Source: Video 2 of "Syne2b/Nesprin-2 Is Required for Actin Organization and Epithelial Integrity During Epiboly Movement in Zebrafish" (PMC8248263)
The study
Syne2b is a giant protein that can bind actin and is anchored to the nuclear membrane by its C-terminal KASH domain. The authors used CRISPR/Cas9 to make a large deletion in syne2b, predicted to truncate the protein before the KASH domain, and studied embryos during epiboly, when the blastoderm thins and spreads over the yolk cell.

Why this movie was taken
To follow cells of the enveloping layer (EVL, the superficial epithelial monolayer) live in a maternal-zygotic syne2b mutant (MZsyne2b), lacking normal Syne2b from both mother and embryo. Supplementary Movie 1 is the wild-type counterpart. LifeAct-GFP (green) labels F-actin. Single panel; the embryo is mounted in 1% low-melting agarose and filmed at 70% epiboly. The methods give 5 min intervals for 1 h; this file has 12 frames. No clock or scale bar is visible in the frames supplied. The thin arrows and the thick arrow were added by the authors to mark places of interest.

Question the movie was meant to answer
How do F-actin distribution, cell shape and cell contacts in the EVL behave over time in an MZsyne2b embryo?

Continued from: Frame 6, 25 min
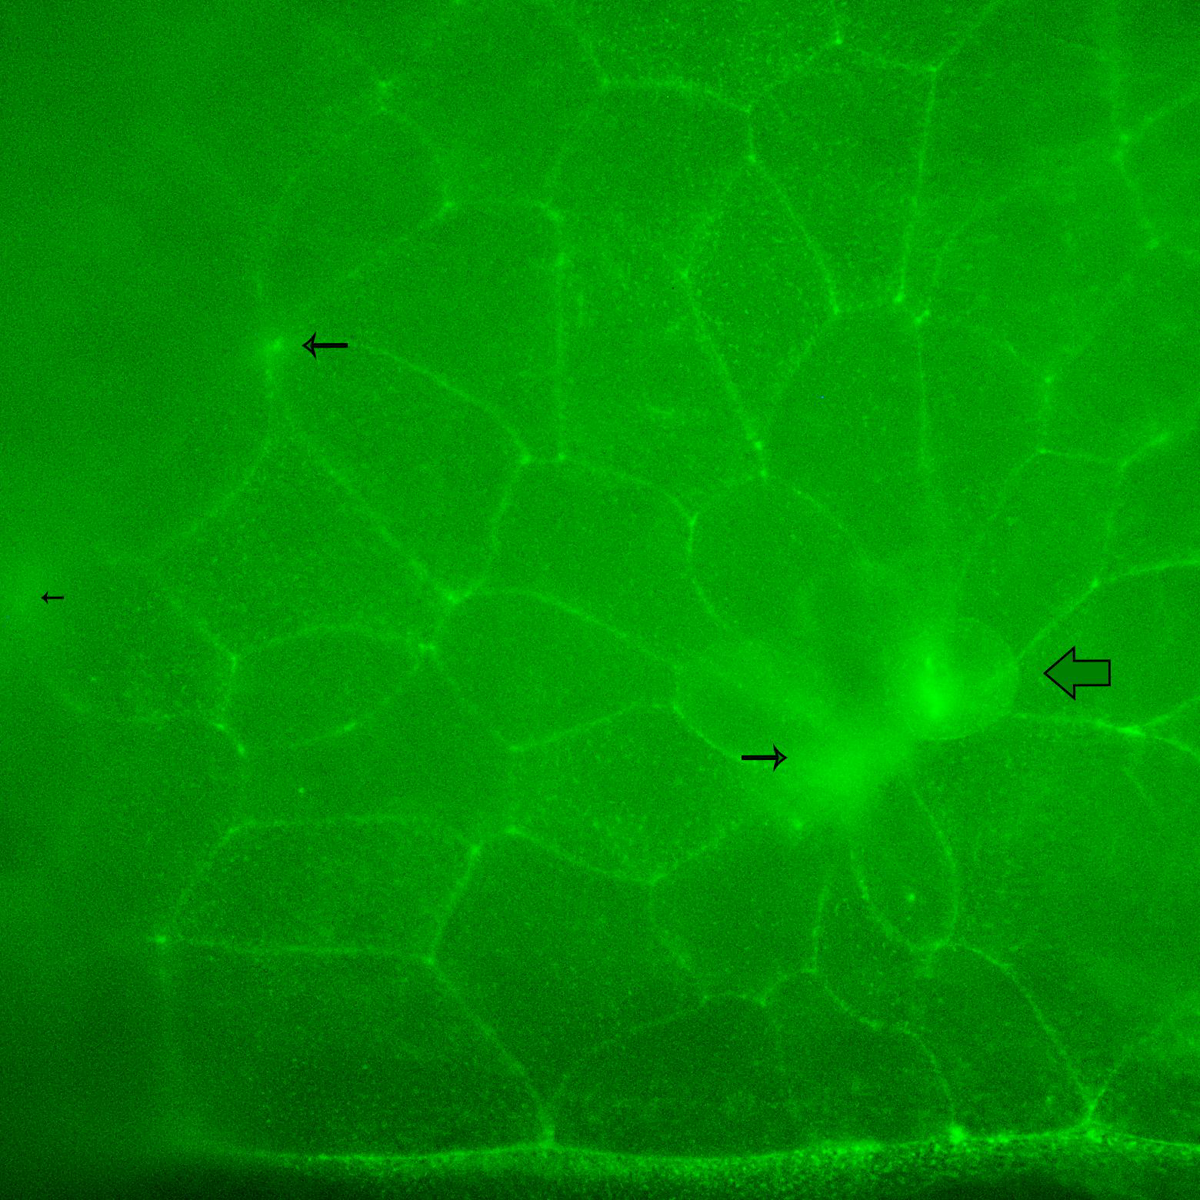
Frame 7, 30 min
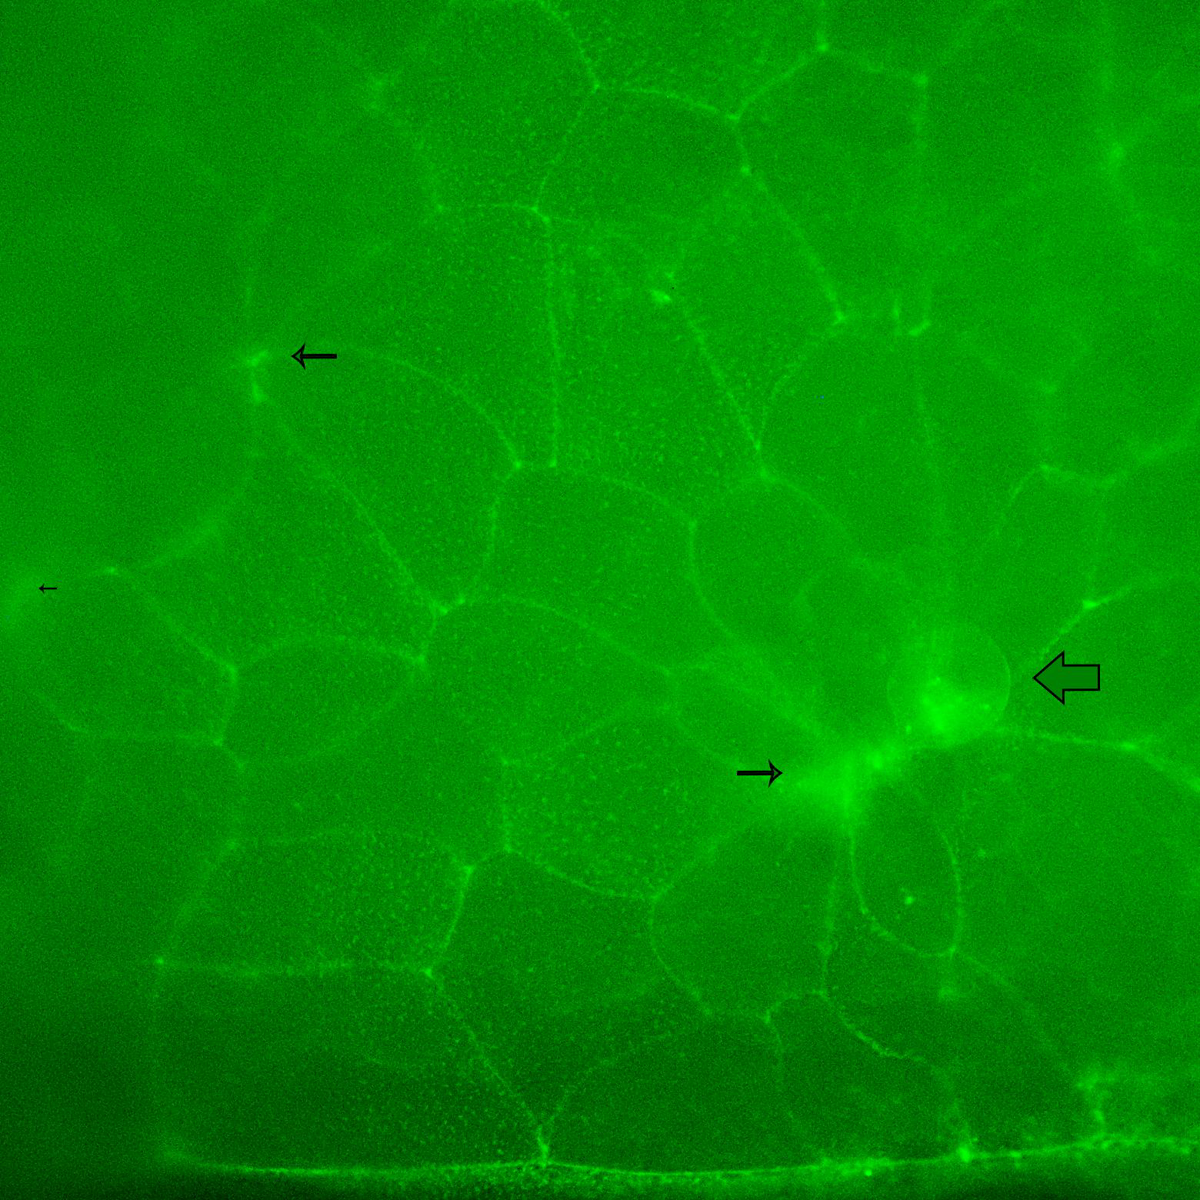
The contracted cluster now reads as one connected F-actin structure. The main focus tapers into a narrow actin-rich neck that reaches the patch at the round profile, which supports the idea of two linked contractile sites, though sharper focus probably reveals this bridge rather than new assembly.

The patch has moved to the vegetal side of the profile, while the thin circular rim, now visible almost all round, keeps its size and advances less. The rim also no longer lines up with the junction on its animal side, which fades out just short of it. The profile is therefore probably a dome, a large bleb or a rounded, partly detached cell at another depth. Its constant size shows no further swelling but does not exclude detachment. In later zebrafish epidermis, rounded surface cells can be retained for long periods without extrusion (PMC8496789).

Spreading continues: vertices between cluster and margin advance more than most animal-side ones, and the main focus advances about half as far as the margin or slightly more. Marginal junctions stay inserted, with no open gaps.

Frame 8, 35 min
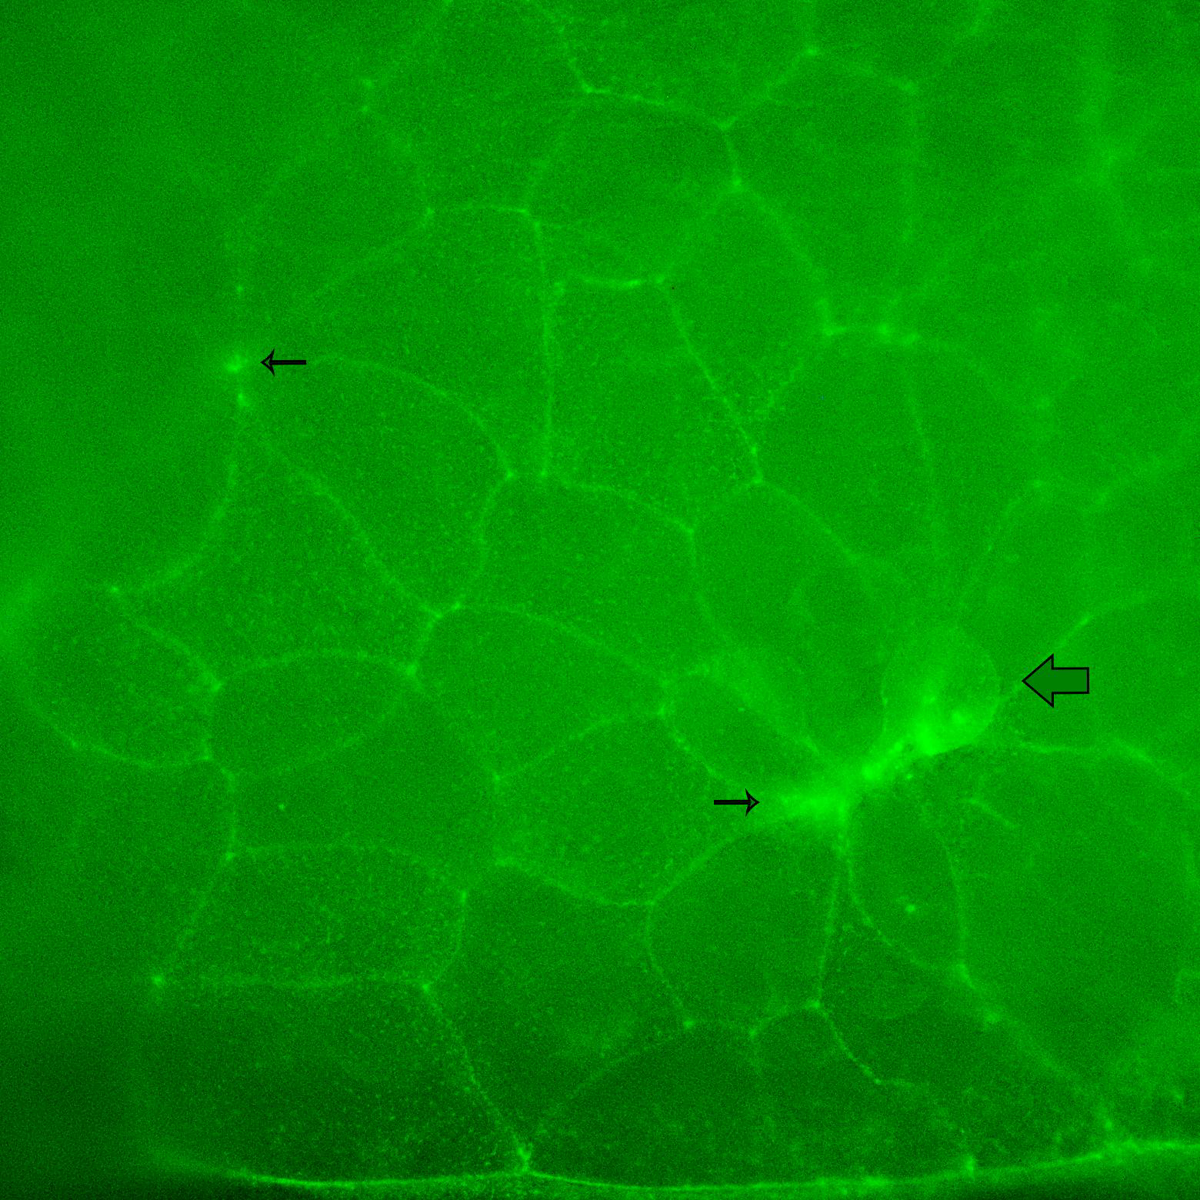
The contracted cluster stays coupled to the spreading sheet, and load seems to be running through its vegetal contacts. The teardrop cell's shared vertex moves vegetally and sideways, toward the oblique junction leading to the margin and against the slight sideways drift of most neighbours. The adjacent junction between focus and marginal cells has lost its kink and runs nearly straight. Both fit tension between focus and margin. The focus advances nearly as far as the teardrop tip, so that cell is displaced more than lengthened.

The neck of F-actin is more sharply continuous, with the patch capping the vegetal side of the round profile, supporting one linked contractile structure. Fading apical puncta elsewhere suggest a focus shift, so this need not be new assembly. The profile does not clearly grow. The neighbouring junction now runs past its rim and joins the actin patch, which keeps open the idea that the rounded body sits above or below the junctions while the patch lies among them.

The lower lateral plaque has reached the edge of view, so its fate cannot be followed. Other contacts hold; junctions sharpening on the animal side are probably refocused.

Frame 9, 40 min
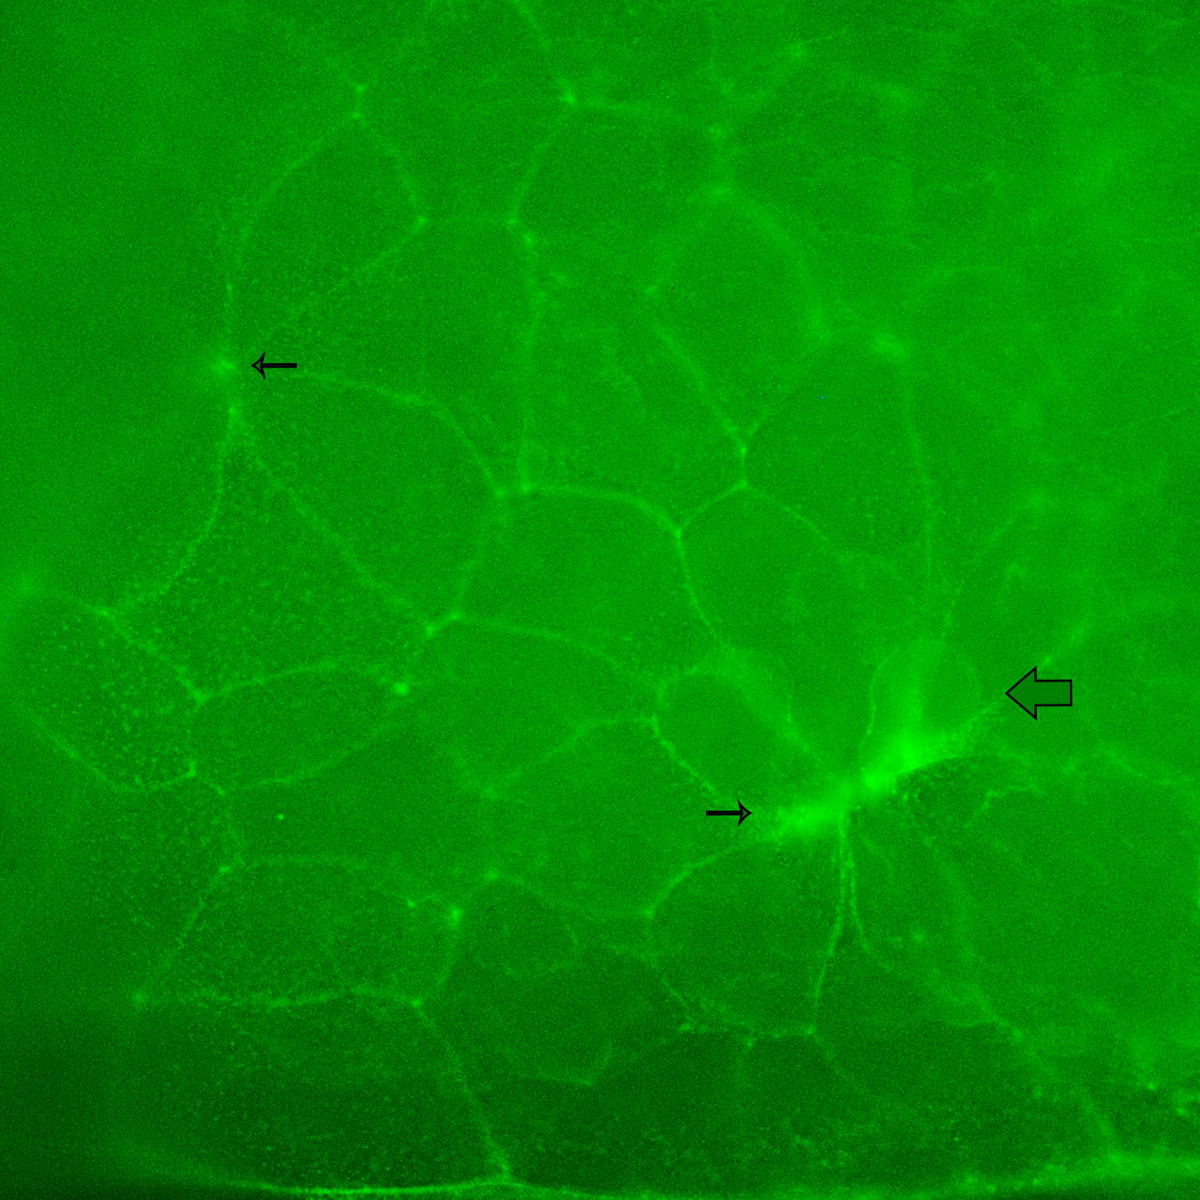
The F-actin cluster thickens without clearly contracting. The neck between the main focus and the patch at the round profile has become a short, thick bar whose far end tapers toward the lateral junction, but the two sites are at most about a tenth closer than before, within the blur. The profile moved less than the patch, so they are probably not one rigid unit and may lie at different depths. Its crest stays round while its side nearest the focus begins to run down toward the patch, so the rounded body may be tethered there.

Vegetally, the straight junction from the focus lengthens because its marginal-side vertex advances more than the focus. The teardrop cell's adjacent edge straightens beside it, leaving the cell between them a narrow wedge at the focus. Both fit continuing pull between cluster and margin. The teardrop's far edge and tip vertex have blurred, so whether that contact keeps its form is uncertain. Fine radial streaks and a crooked F-actin line beside the bar may be puckered cell surface.

The lateral junction and some marginal ones have faded, while faint rounded outlines, perhaps deep cells, appear elsewhere. Focus has therefore probably shifted, so those contacts cannot be judged lost; sharply focused junctions remain continuous.

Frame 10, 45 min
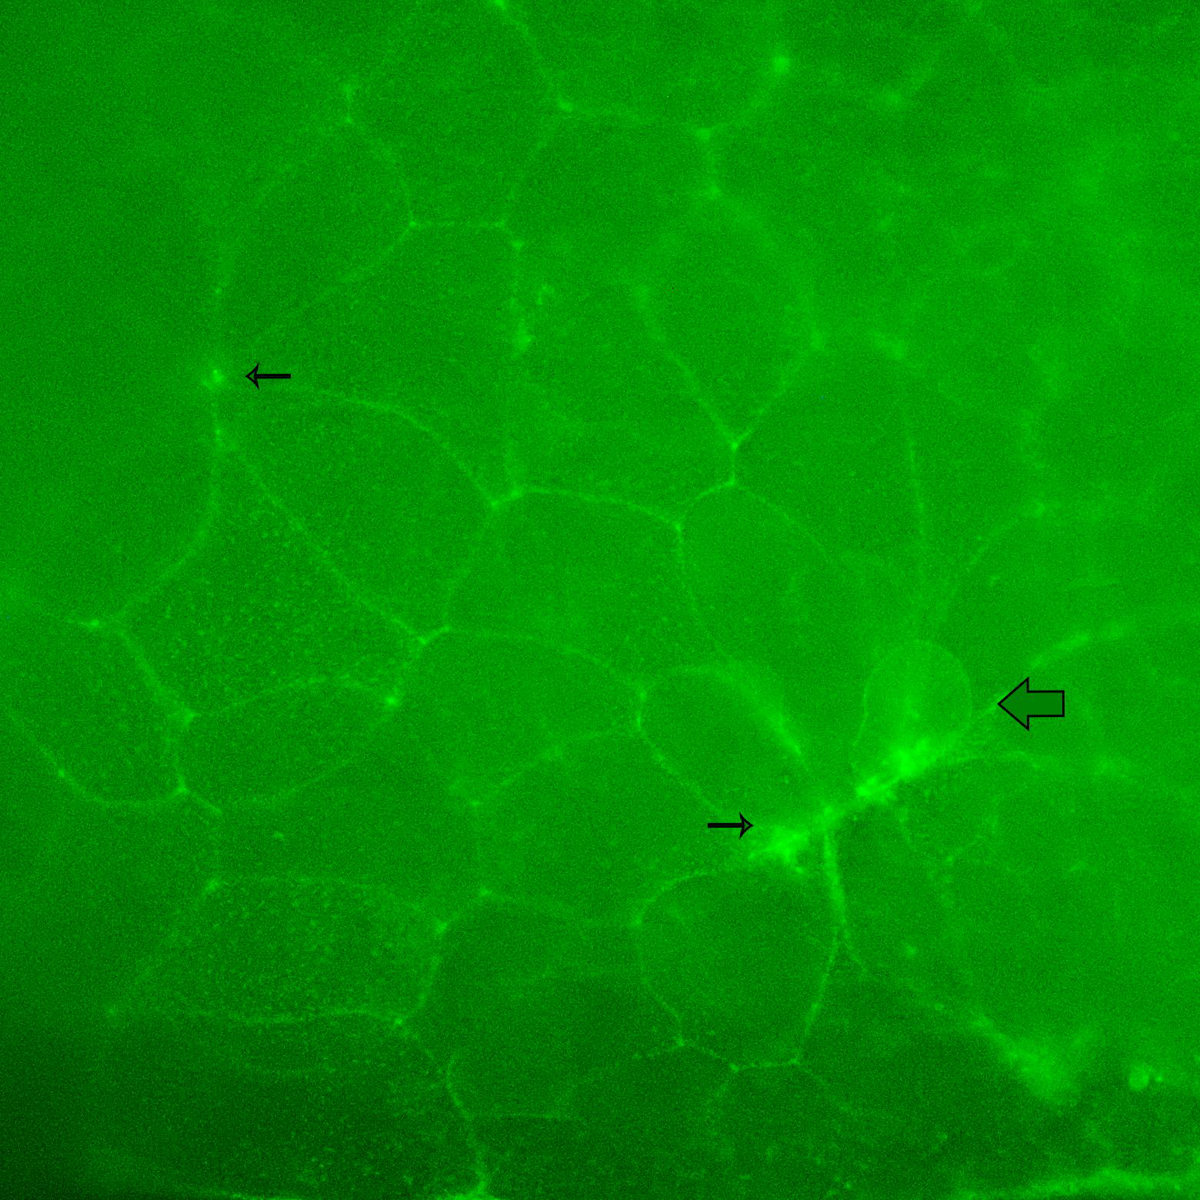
Cells vegetal to the F-actin focus seem to rearrange while staying attached. The two edges that ran side by side from the focus, flanking the narrow wedge cell, now form a single thicker junction that forks farther toward the margin. The wedge's tip has probably withdrawn, letting its neighbours zip together as in a neighbour exchange, though an unresolved sliver could remain between them. The vertex beyond advances more than the focus, so pull toward the margin probably continues.

The cluster begins to lengthen: the focus and patch lie roughly a fifth farther apart and the bar resolves into several clumps. The round profile keeps nearly the same radius at its crest, but its sides now clearly taper to the bar. It therefore still appears tethered there, either as a bulge or as a rounded cell that has not come fully free; complete detachment, as the authors' arrow would suggest, is not seen.

A hazy F-actin accumulation appears over the oblique junction near the margin, with a smaller one beside it; one frame cannot separate new contraction from a depth change. The lateral junction's return confirms its fading was optical. No gaps are evident.

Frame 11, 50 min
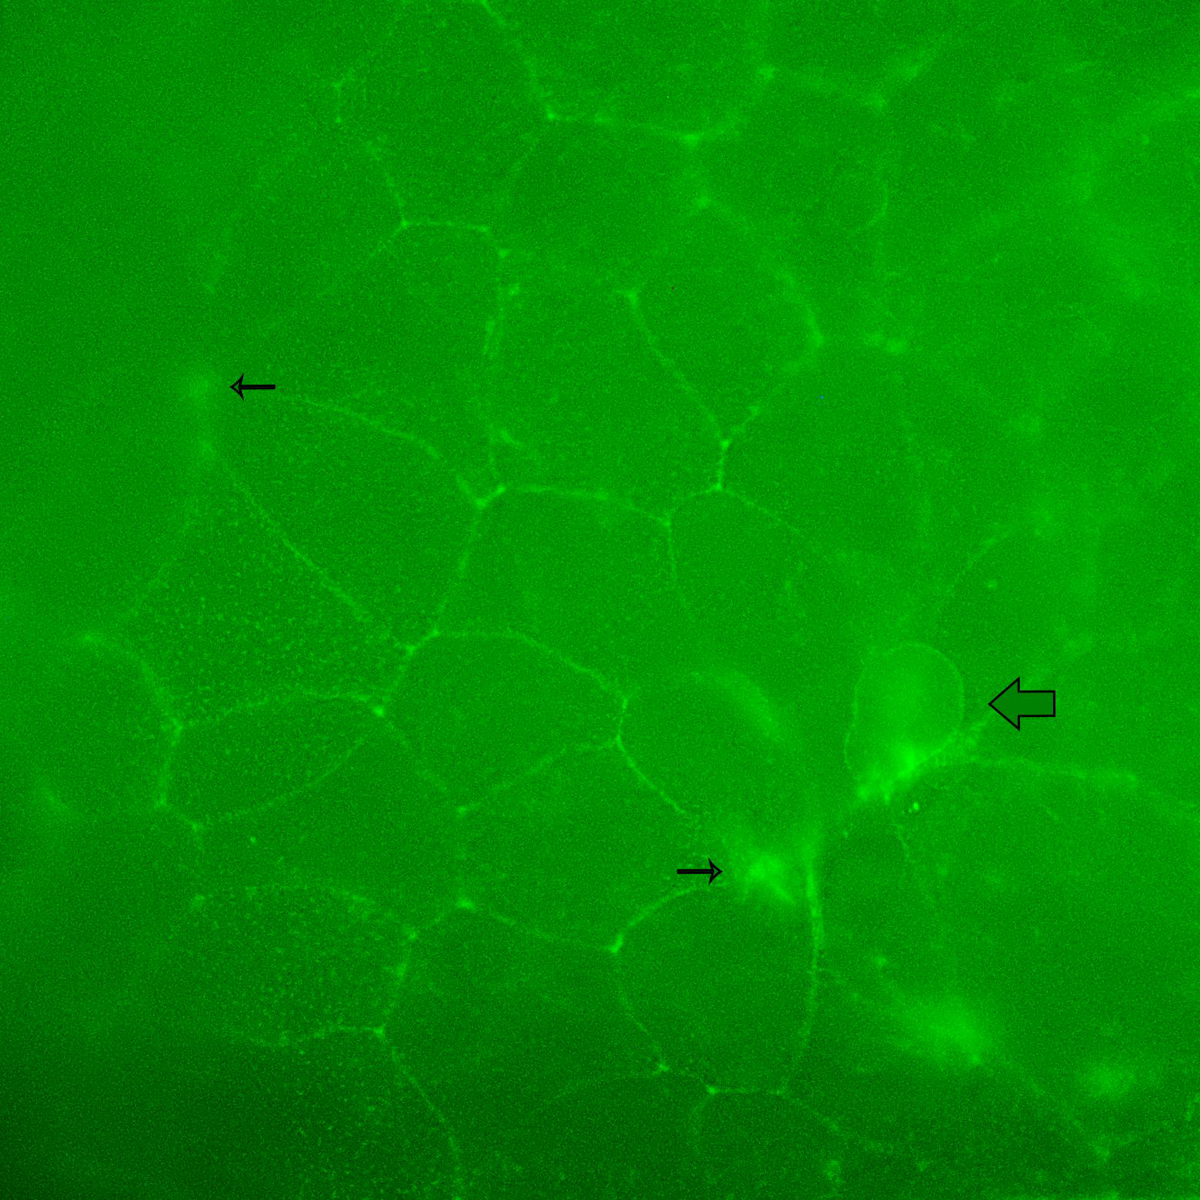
The contracted cluster is being pulled apart along its length. The main F-actin focus moves toward the margin about as far as the nearby marginal-side vertices, while the actin patch at the round profile barely moves and most animal-side vertices advance little, so the two sites separate by about another fifth. The bar between them thins to faint traces, probably because it is stretched or ruptured, although the focus is hazy and part of the bridge may lie out of plane. This weakens the 30 min view of one stable connected structure.

The round profile's crest hardly moves and keeps its radius while its side nearest the main focus spreads a little farther along the bar, widening its base at the patch. That favours a body still tethered there, though its rim may simply be better focused.

The thicker merged junction below the focus persists, supporting the proposed neighbour exchange. A hazy F-actin accumulation still overlies the oblique junction but has shifted far sideways and slightly away from the margin, several times the sideways drift of nearby vertices and against their vegetal advance. If it is the same one, it is probably actin in a cell or yolk structure above or below the sheet, not a contraction of that junction. Fading of the lateral focus looks optical. The marginal band has left view, so its contacts cannot be judged; elsewhere no gaps are evident.

